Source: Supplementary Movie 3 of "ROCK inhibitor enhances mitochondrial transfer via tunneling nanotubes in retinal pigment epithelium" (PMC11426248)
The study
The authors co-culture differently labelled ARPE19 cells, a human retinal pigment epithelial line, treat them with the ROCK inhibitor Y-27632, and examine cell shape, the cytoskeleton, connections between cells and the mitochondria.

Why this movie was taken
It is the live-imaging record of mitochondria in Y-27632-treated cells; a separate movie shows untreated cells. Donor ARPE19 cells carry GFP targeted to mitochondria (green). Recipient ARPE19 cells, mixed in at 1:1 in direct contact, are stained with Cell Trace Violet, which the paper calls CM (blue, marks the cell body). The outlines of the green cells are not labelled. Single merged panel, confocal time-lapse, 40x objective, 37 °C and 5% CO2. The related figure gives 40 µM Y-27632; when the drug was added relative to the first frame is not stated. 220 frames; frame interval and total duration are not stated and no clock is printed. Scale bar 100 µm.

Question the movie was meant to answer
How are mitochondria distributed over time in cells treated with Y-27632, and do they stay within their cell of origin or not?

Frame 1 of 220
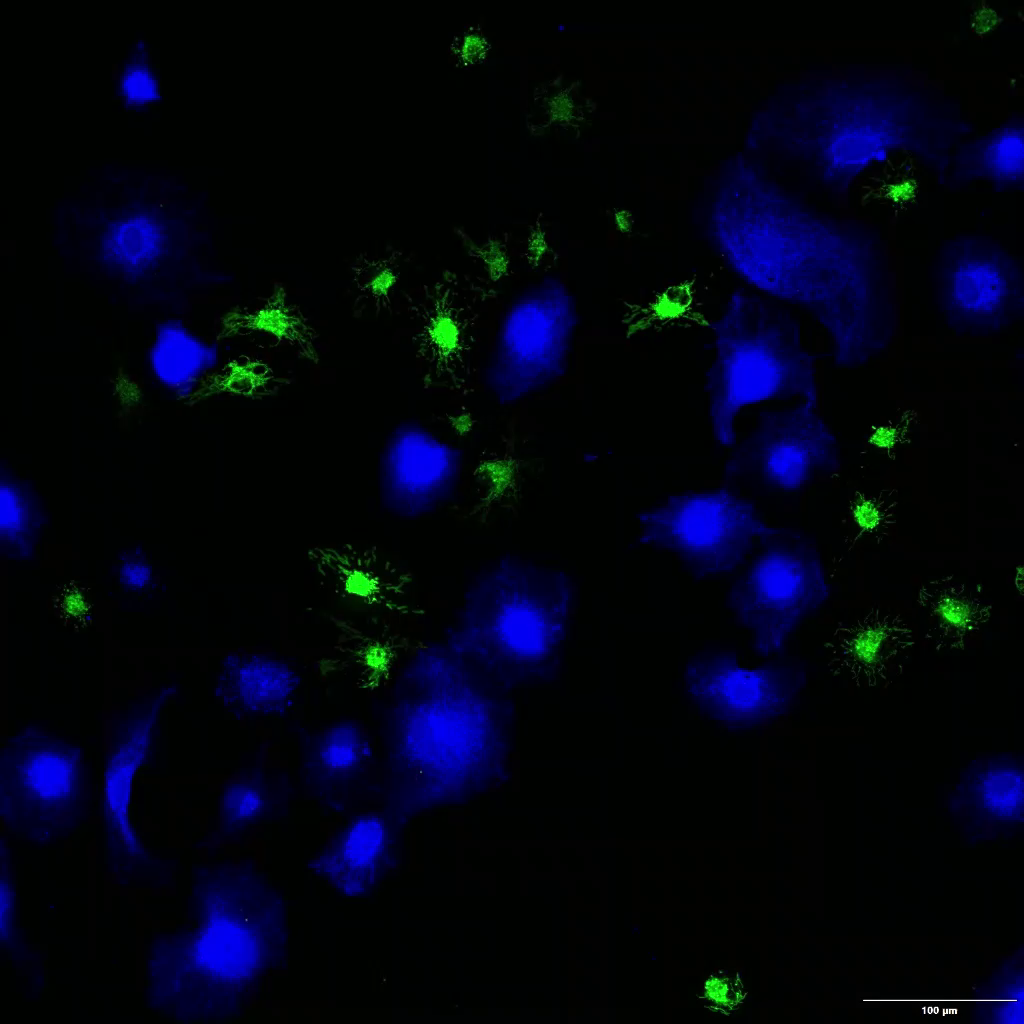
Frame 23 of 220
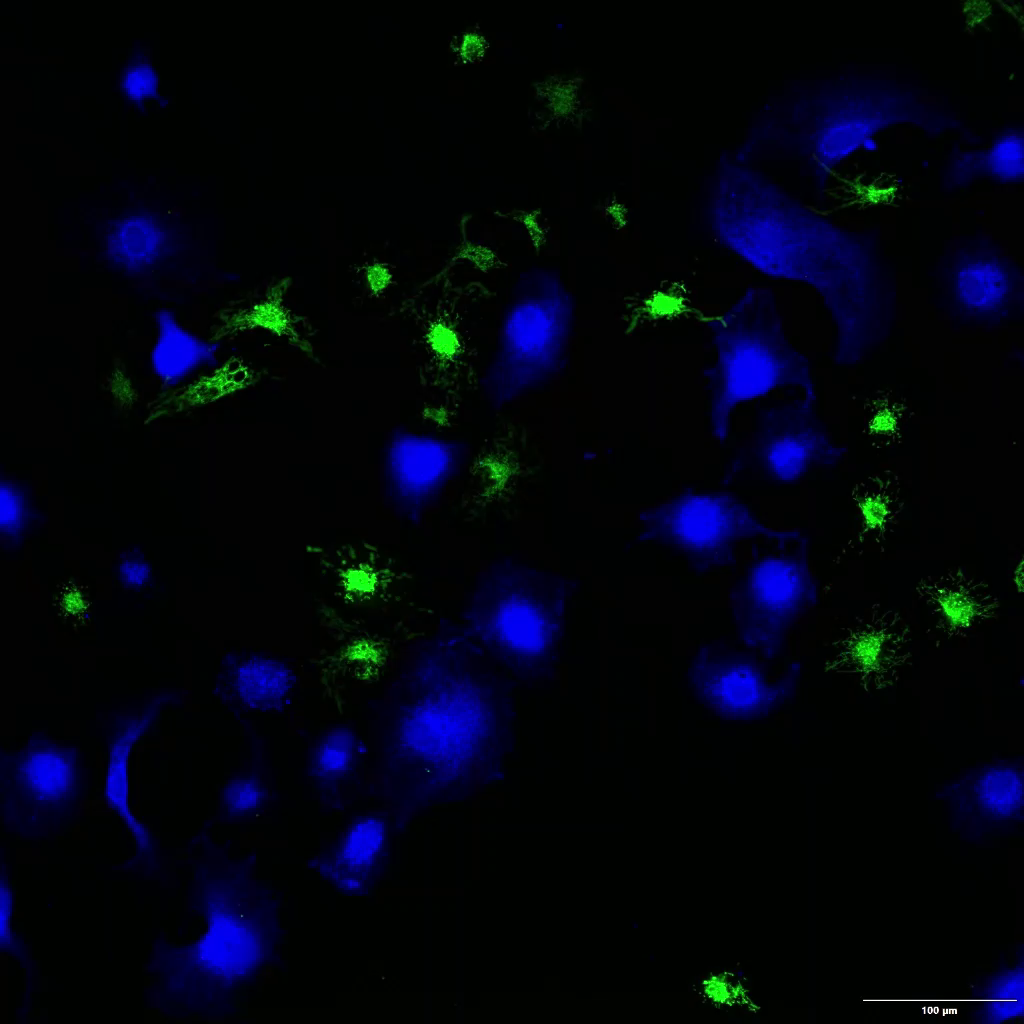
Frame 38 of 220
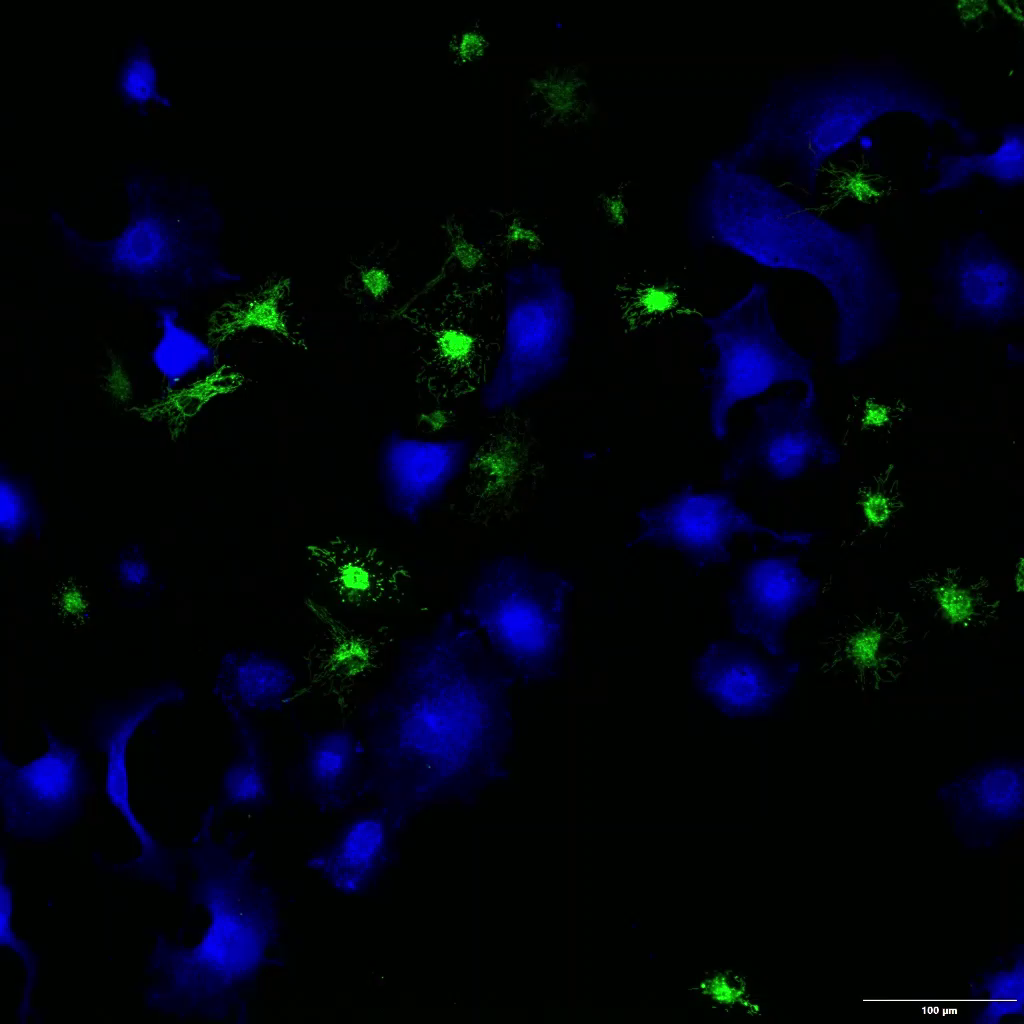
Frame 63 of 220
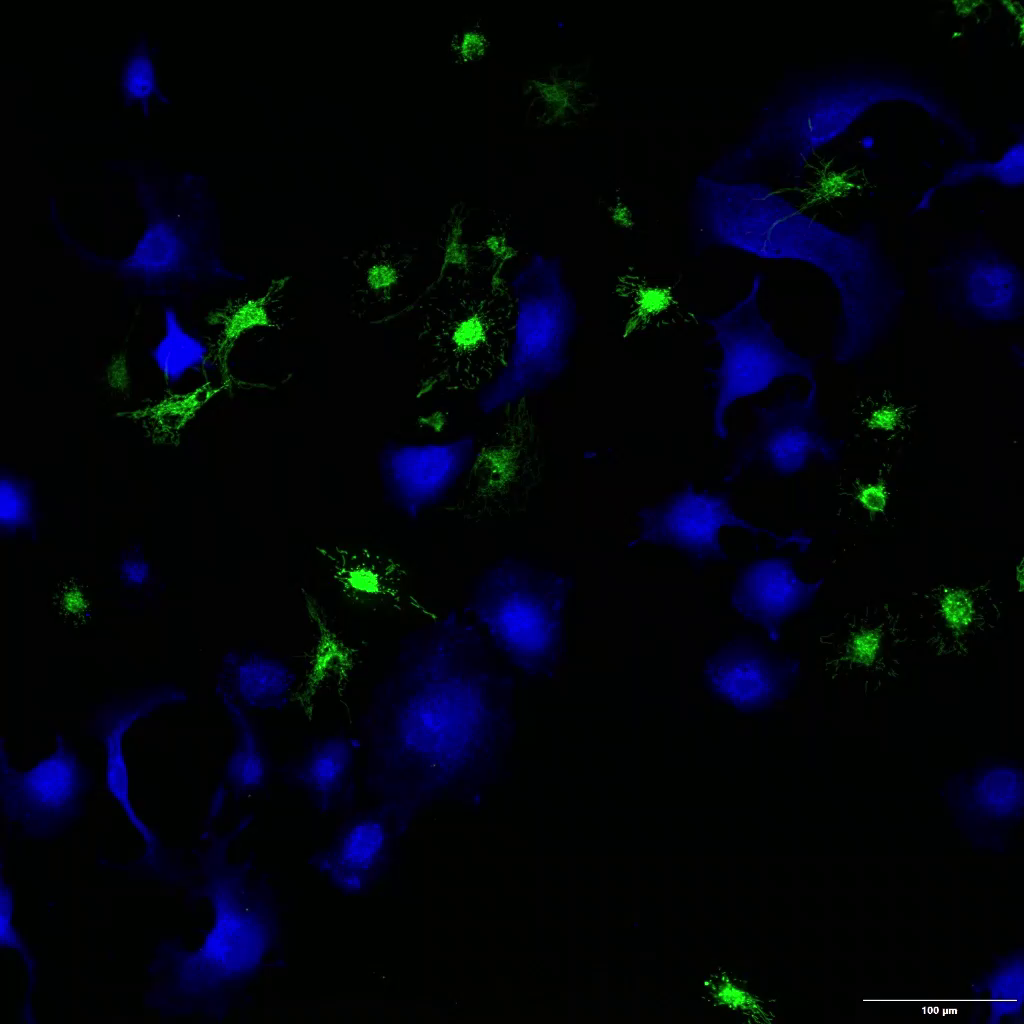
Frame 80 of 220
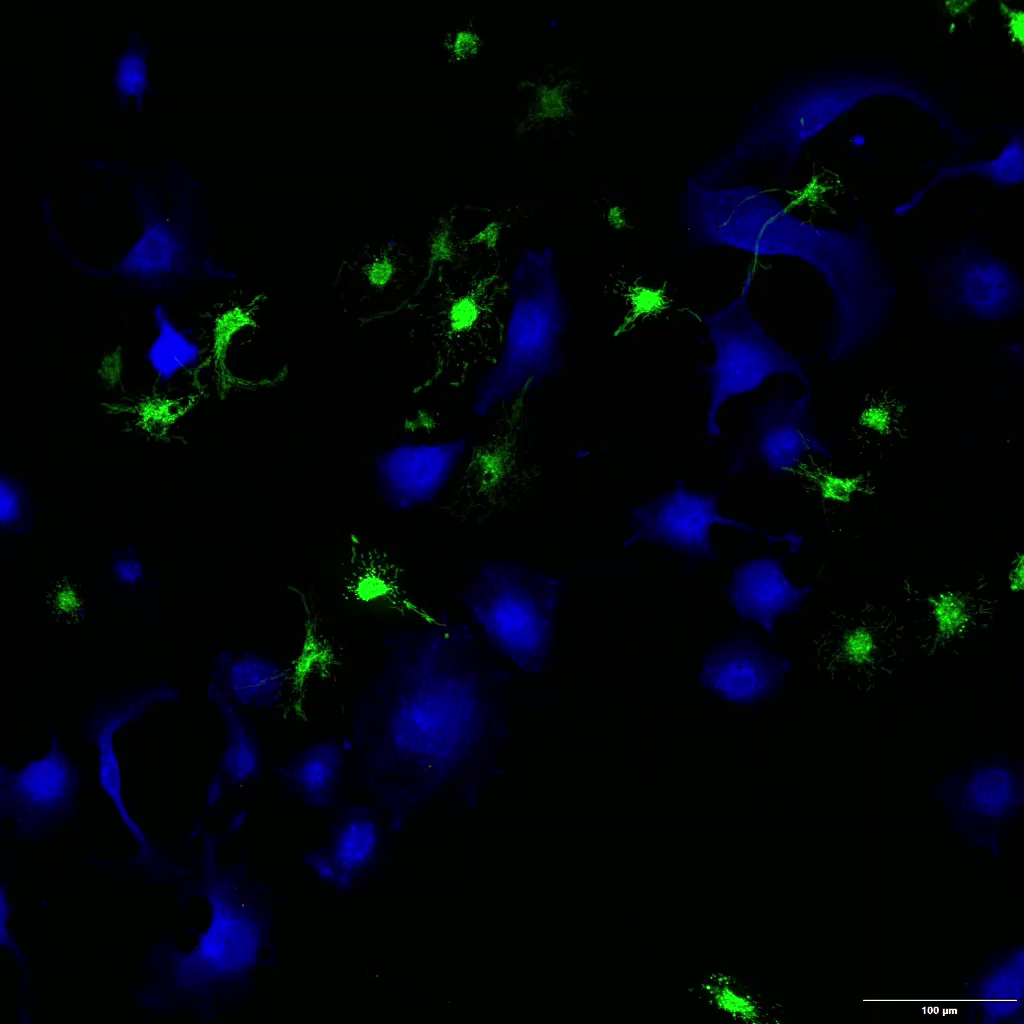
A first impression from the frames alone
Rings and arcs around rounded cell-free windows recur in both donors and recipients. Seen in frames: the crescent recipient and a thin string of CM facing it outline a rounded empty space for most of the movie. The upper-left recipient shows curved tails around another, the upper giant thins to an arch over a gap, the right-side donor forms an arch by 159, and the left-hand inner donor nearly closes a loop by 220. The windows are roughly 50-100 µm across. Established knowledge: in endothelial cells, blocking RhoA signalling can open large transcellular holes by a dewetting-like process, with the rim limiting their widening. Inference: some ARPE19 arms may be rims of holes opened in a thin spread cell, with mitochondria confined to the rim, and not newly grown processes. That would change what a long mitochondrial arm means. Growth around an obstacle, or retraction between fixed adhesions, could also give these shapes.

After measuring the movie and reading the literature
Rounded gaps are not large holes through cells
The rounded gaps framed by curved arms in drug-treated retinal pigment cells are real, but in the one labelled cell where a gap's opening was filmed it was the cell's outer edge pulling inward, and none of the five named gaps was seen to open as a large hole inside a cell.

When ROCK is inhibited, retinal pigment cells become flat, scalloped and branched. The first reader saw rounded spaces framed by curved arms and asked whether the arms are rims of holes opened through a cell, as in endothelium when RhoA is blocked.

First, what cannot be tested: donor membranes, adhesions and tension are unlabelled, and two of the five windows are already open at frame 1.

The curved shapes are real. Only one window opens on film in a labelled cell body, the upper-left recipient. Its lamella is notched at the outer margin at frames 28-31 and becomes a smooth bay by 34-40. Of the area finally lost, none is gone at frame 28 and 85% by frame 40, while the outer tip stays within about 15 px to frame 106. The bay reaches about 3080 µm² and its fitted radius grows from 19 to 31 µm. No enclosed hole appears at thresholds 4-6. At thresholds 8-12 dim enclosed patches do occur at frames 24-32, some before any loss, so brief thinning behind the edge is not excluded. I read this as a free edge retracting and leaving a tail; fixed adhesions are inferred.

The other four differ. The upper giant's window holds a donor. The crescent's is a gap among several cells. The right arch encloses a recipient, and its arm tips could not be tracked. The loop's arm advances about 47 µm, though much of its window lies where the body had been. So 0 of 5 was seen to open as an enclosed large hole.

Movie 1 shows one round donor growing two arms that arch over a neighbour in bright field. Movie 2, the same field with actin, shows bays in one star-shaped cell; its small pores are pockets closed off between an arm and a spreading lobe, which then fill. Untreated cells keep smooth outlines but are barely spread.

The paper pictures such shapes, including this arch in Fig 6C, bays in SEM, and curved connections in Supplementary Fig 3C, without discussing how they open. The nearest opened study describes concave circular edges between attached points, with radius rising with span, in U2OS cells. RhoA-inhibition holes reach about 10 µm radius and reseal.

The hole reading is not supported. One caution survives, from one recipient: a long thin tail can be the residue of a retracted lamella and not new growth.

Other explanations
Dewetting-type transcellular holes as the source of the named windows: about 7%. For: RhoA inhibition opens holes in endothelium; dim patches behind the upper-left edge at frames 29-32 in some thresholds; two windows predate the film. Against: no enclosed hole at thresholds 4-6; the notch is open to the outside; published holes reach about 10 µm radius and reseal, these are larger and last over 100 frames.
Obstacle inside the window as the main cause: about 8%. Occupants are seen in 2 of 5; an invisible donor body elsewhere cannot be excluded.
Thin lamella still filling the windows below CM detection: about 4%. SEM of other treated cells shows bays with apparently bare substrate; not tested in these cells.
Display or focus artefact: under 1%; the upper-left bay deepens frame by frame before the rescaling at about 93.

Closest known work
Nearest opened: PMC8391736 (passages): U2OS cells form concave, near-circular actin-lined edges between adhesive regions, radius rising with span, persisting without NM IIA on structured substrates. Same: circular concave free edges, larger radius with larger bay. Differs: micropatterns, knockouts, no Y-27632 time course, no ARPE19. 
PMC11426248 (opened, source): the same shapes pictured in treated ARPE19 but read as nanotubes and axon-like mitochondria.
PMC5490010 (opened, passages): transendothelial holes under RhoA inhibition, about 10 µm radius, resealing; differs in being true enclosed holes.
PMC4766498 and PMC10959525 (listings only): Y-27632-driven edge dynamics in fibroblasts; membrane mechanics of RhoA-inhibition tunnels.
Left as new: only the filmed opening of one bay in one ARPE19 recipient, a small detail.

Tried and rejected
Small pores in Movie 2 (frames 45-50 and 57-62), which I had thought might be true apertures: frame by frame the first begins at 44 as a pocket between an arm and a spreading lamellipodium, is closed off by 45-46 and fills by 51; the second likewise forms between an arm and a lobe at 57-59 and shrinks. Rejected as holes. Movie-wide hole search in the main movie: candidates mostly change with threshold and frame or are gaps between cells. Closed-ring test of the loop at 220: none. Arch arm-tip tracking and the fixed-cell drift check failed. Upper-left outline after frame 107 failed at threshold 5. My earlier by-eye loop advance of 60 µm is replaced by the measured 47 µm. Frame interval not established.

